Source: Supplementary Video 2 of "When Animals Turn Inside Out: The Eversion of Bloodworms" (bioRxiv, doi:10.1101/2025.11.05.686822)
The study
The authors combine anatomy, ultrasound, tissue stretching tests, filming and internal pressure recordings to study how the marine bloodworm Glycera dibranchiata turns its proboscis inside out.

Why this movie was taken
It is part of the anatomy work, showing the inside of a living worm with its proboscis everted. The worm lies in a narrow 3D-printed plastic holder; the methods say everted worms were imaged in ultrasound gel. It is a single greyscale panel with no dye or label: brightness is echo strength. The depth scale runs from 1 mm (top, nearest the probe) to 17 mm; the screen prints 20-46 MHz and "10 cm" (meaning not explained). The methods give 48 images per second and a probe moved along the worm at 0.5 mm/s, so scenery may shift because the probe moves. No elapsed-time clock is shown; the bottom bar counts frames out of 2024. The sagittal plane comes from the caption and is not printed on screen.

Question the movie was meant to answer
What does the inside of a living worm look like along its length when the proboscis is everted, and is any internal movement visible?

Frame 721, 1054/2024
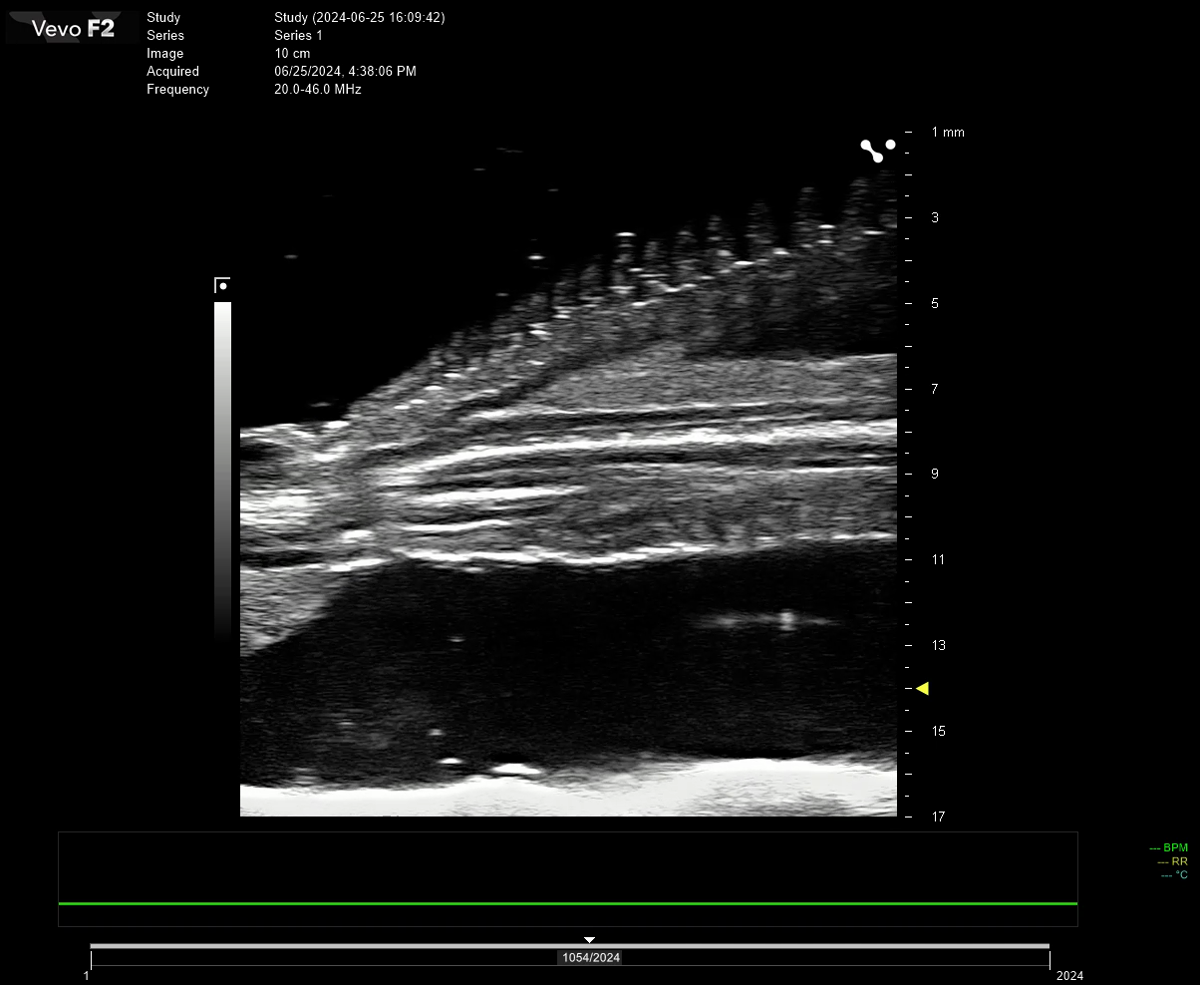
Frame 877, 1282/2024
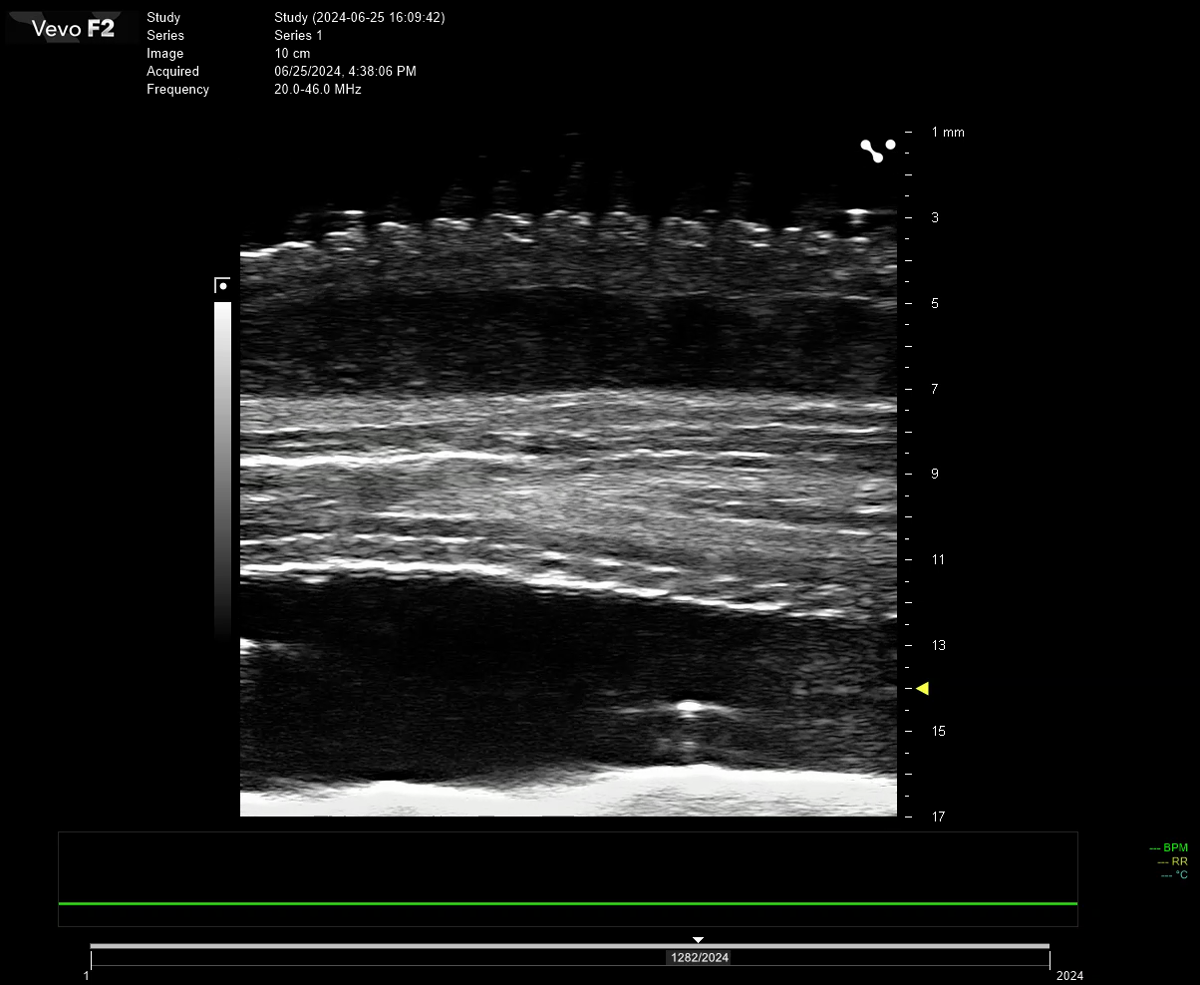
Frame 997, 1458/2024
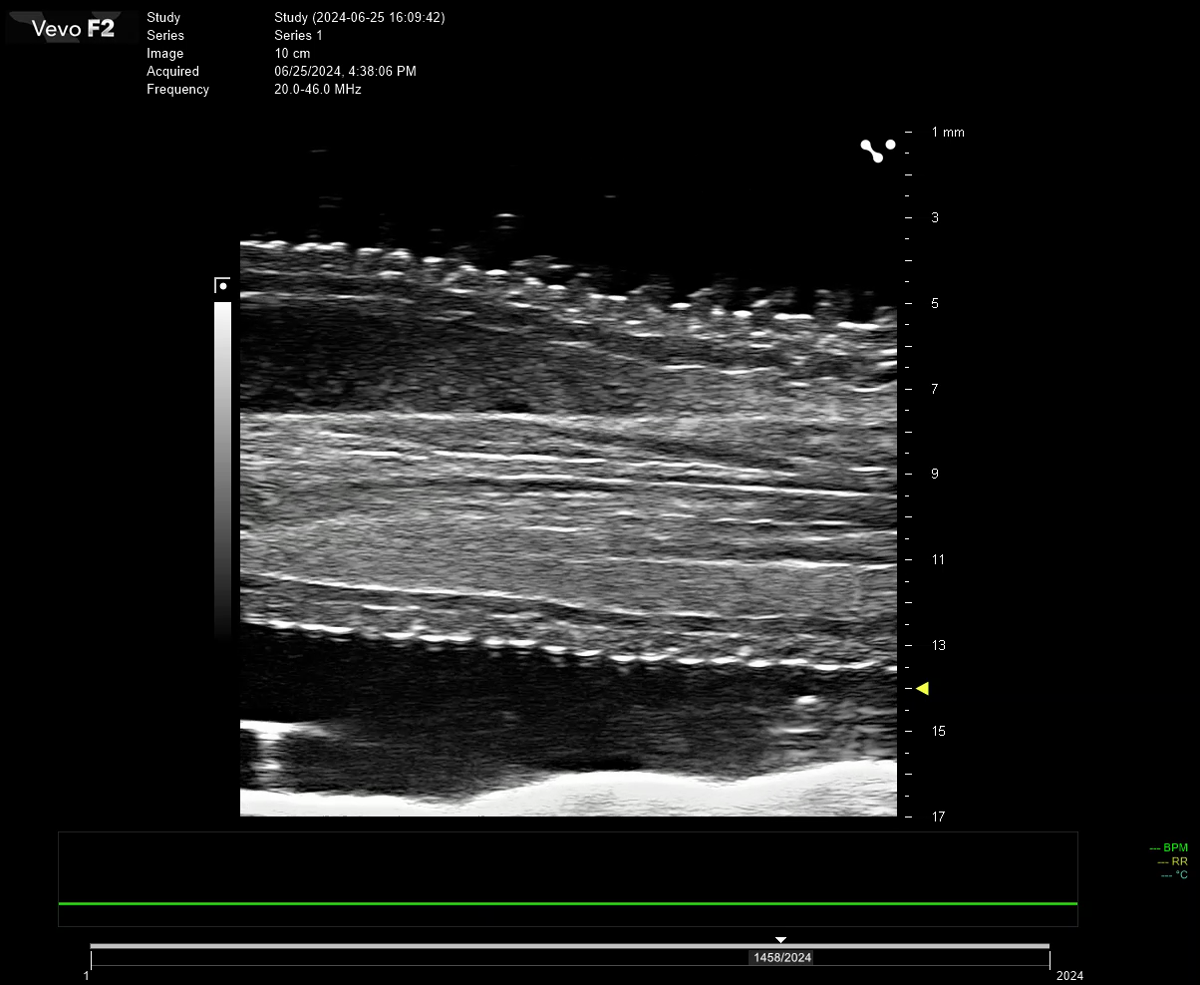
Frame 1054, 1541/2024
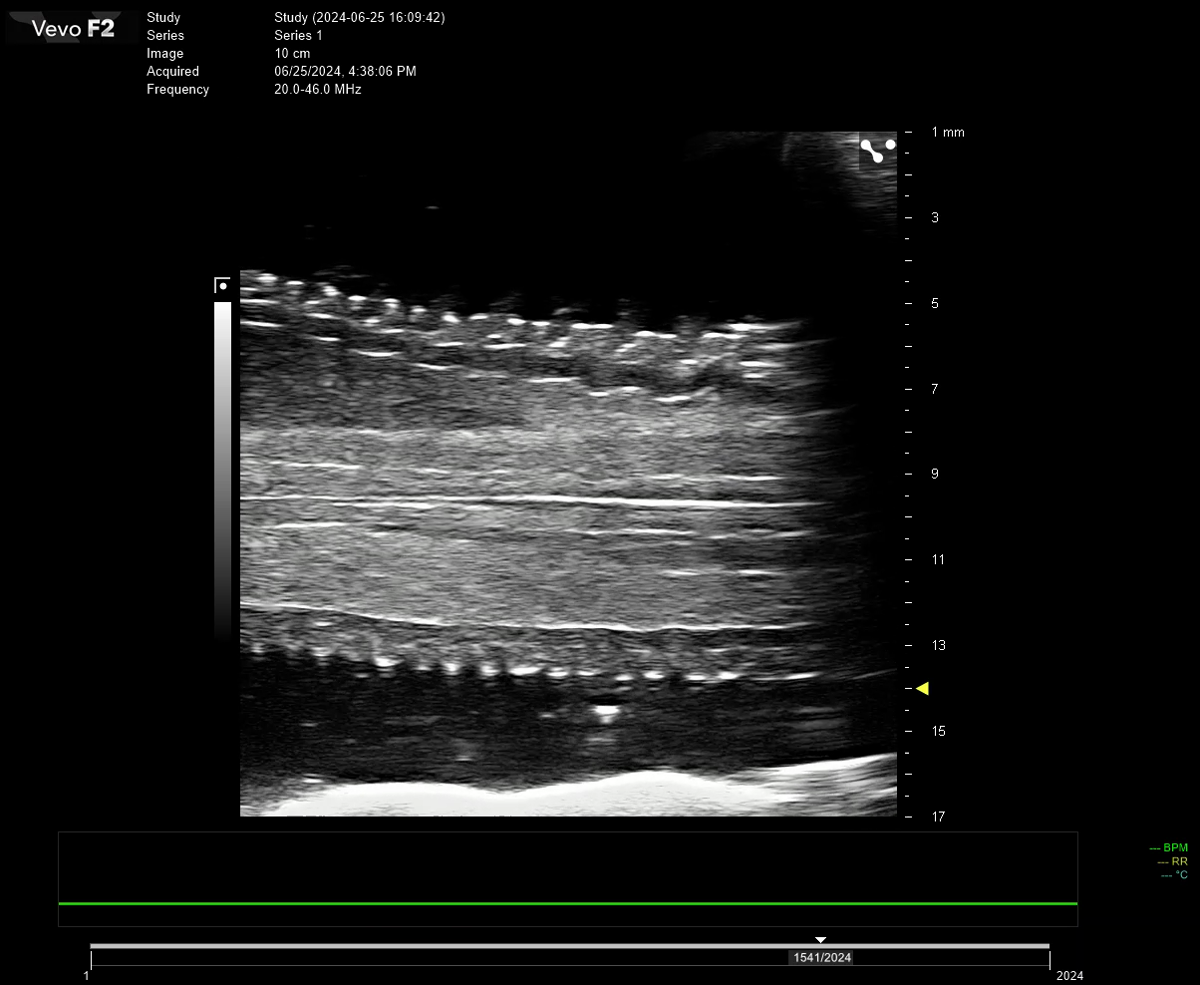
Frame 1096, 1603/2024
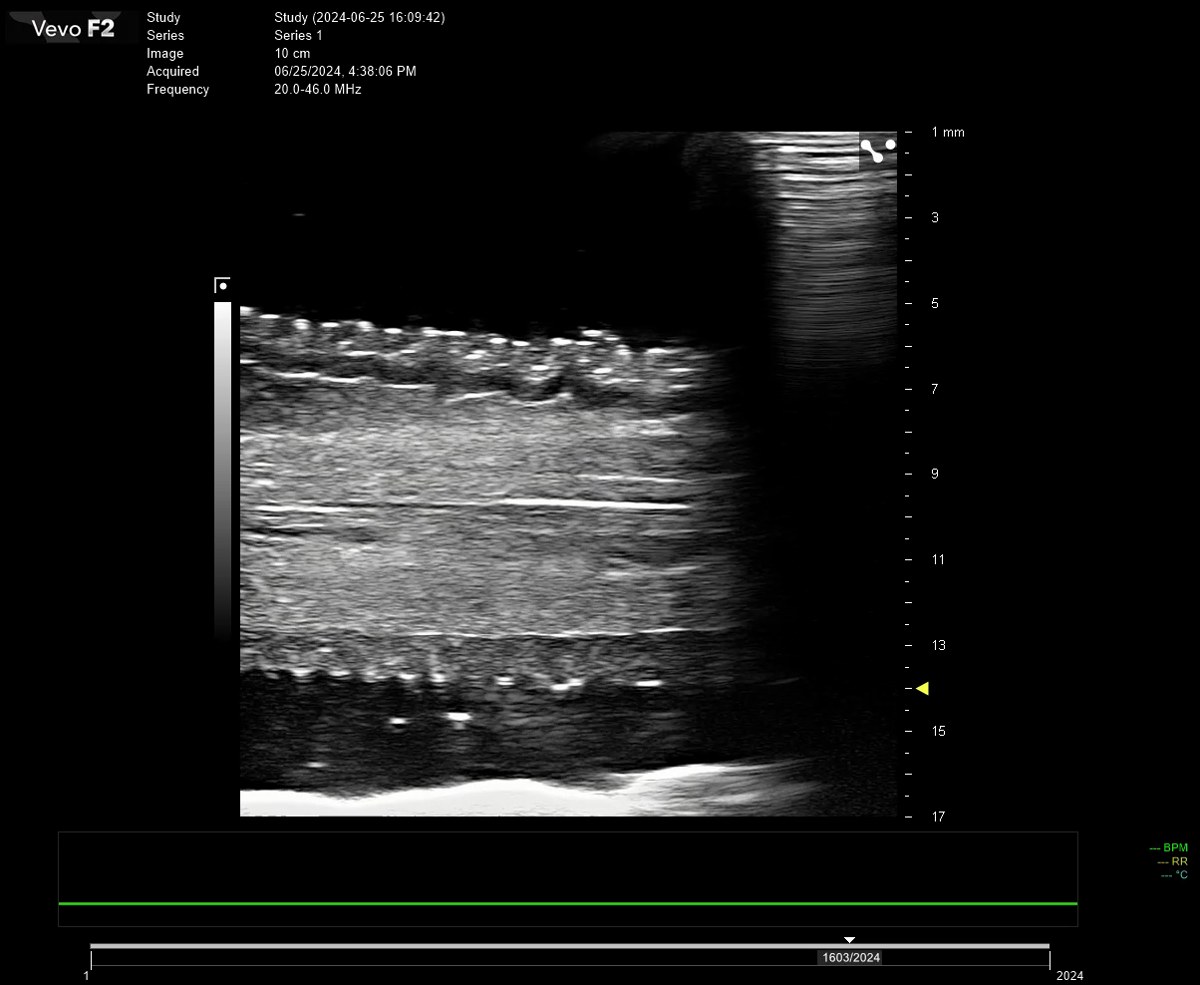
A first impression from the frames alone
Faint echoes in the trunk's coelomic space travel from the near wall toward the core while wall and core stay fixed. Seen, as measured in the notes: echoes move inward by about 0.05-0.07 mm per clock count from about clock 1140 to 1458, with a slight tailward lean, while neighbouring structures keep their patterns. This is the only directed internal motion in the movie. Inference: the candidates are coelomic circulation, for example driven by cilia on the coelomic lining; sinking clumps; or streaming pushed by the ultrasound beam, which would also run away from the probe. The speed resembles the scan's own advance, so apparent motion from the moving plane also needs excluding.

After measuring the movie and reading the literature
Ultrasound beam may be stirring the worm's fluid
In one scan of one worm, faint specks in the fluid under the near body wall really do stream away from the probe, and they speed up while they are under the moving beam, so the ultrasound itself is the likeliest, but untested, cause.

First, what is missing: no stationary probe, power change, opposite view or dead worm exists, so the cause is untested. Everything below comes from one scan of one worm.

The bloodworm's trunk holds fluid between body wall and gut. Here the near-side part is dark, while the proboscis contains bright, settled haemolymph. The first reader saw faint echoes in the dark layer moving inward. That is real. After removing the scan shift, patches match about 8-10 px deeper in each successive decoded frame, and not for mirrored displacements or frames 12 apart. All 29 of 29 space-time cells move away from the probe. Wall and core, measured the same way, show only the rigid drift of about 0.5 px. The flow slows at the core and leans tailward except at the front.

Five other regions, including the bright haemolymph, show no directed motion. The bright fluid's speckle does lose correlation faster than tissue, so it is not motionless, but it is not being carried anywhere measurable.

What drives the flow? Fluid enters the field at the right edge and leaves at the left, so screen position measures exposure. Within one stretch of body, speed rises in 20 of 23 steps and never falls. At one moment, the stretch newer to the beam is slower in 11 of 21 comparisons, equal in 6 and faster in 4. Screen position is the best single predictor. But adding body place improves the fit greatly, and body place plus exposure is mathematically the same as body place plus a steady speed-up in time. So the data favour exposure without proving it.

I put beam-driven motion at about 60%. An attenuated beam is known to push fluid along its path (PMC6071378). Against it, simple streaming should reach full speed in about a second, while the rise here lasts the whole crossing, 6 or 30 seconds depending on which stated scan setting is right. Circulation made by the worm is about 18%. Sinking cells, helped by gravity along the same line as the beam, are about 15%. Scan-plane motion and noise share the rest.

The paper reads speckle motion in Videos 1-2 as active pumping, with no direction or control in the passages found. In this movie the only directed flow found is at least as well explained by the beam; Video 1 could not be tracked. The reader listed streaming among three candidates without choosing, so the interpretation is partly supported. The value is mainly a caution, plus a direction and map the paper does not give.

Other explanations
Circulation made by the worm, cilia or muscle (about 18%). For: live animal; trunk pressure varies between eversions over seconds in Fig. 7c; a speed-up over time plus place-to-place differences fits equally well. Against: ciliary flow should run along surfaces and have a return; wall and core stay fixed.

Sinking cells or clumps (about 15%). For: downward; the paper says haemolymph settles within 5 minutes. Against: a 2 mm layer would clear in seconds at these speeds without resupply; a single cell should sink at only tens of micrometres per second (Stokes estimate, inference); steady sinking should not about double in speed. Slow supply of clumps is not excluded.

Apparent motion from the moving or tilted scan plane (about 5%). Against: wall and core above and below show 0.5 px where the fluid shows 5-16 px, and solid structure stays correlated.

Noise, reverberation or repeated frames (about 2%). Against: null, mirror and gel controls are flat; wall reverberation would drift at only a small multiple of 0.5 px.

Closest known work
- Source preprint 10.1101/2025.11.05.686822 (opened, passages): nearest on the animal. Same movie; reads speckle motion as active pumping. Differs: no direction, map or controls.
- PMC6071378 (opened, passages): nearest on mechanism. Reviews as well known that an attenuated beam pushes bulk fluid with a force proportional to attenuation and intensity. Differs: theory, then porous tissue; no imaging of a live animal.
- PMC13096658 (opened, passages): simulated streaming near a clot, 0.3-15 MHz; speed rises with pressure.
- PMC11348193 (search result only): speckle-decorrelation flow measurement, related method.

Left as new: the direction, map and speed trend of this flow in this movie, and the caution about the pumping reading. Streaming from diagnostic pulses in cysts or blood is recalled, but searches gave no open paper to verify it. Glycera and annelid circulation searches listed nothing on this flow.

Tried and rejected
- First tracking on log brightness was swamped by the brightness ramp at the core; replaced by locally normalised patches.
- Long arrows in empty gel on the whole-worm map: edge-of-search noise.
- Front end of the layer (columns 2680-2900) mixes wall with fluid and returns wall values in parts; excluded from the speed fit.
- Echo-free entering edge as a front marker: clear only early, weak.
- Claim that body place explains nothing: withdrawn after the nested fits.
- Flow in other dark spaces: none found in the pharynx chambers or the band above the bright fluid; proboscis lumen has no echoes. In the upper pharynx chamber the peak was at no motion, so its mirror value is uninformative.
- Video 1 tracking failed.

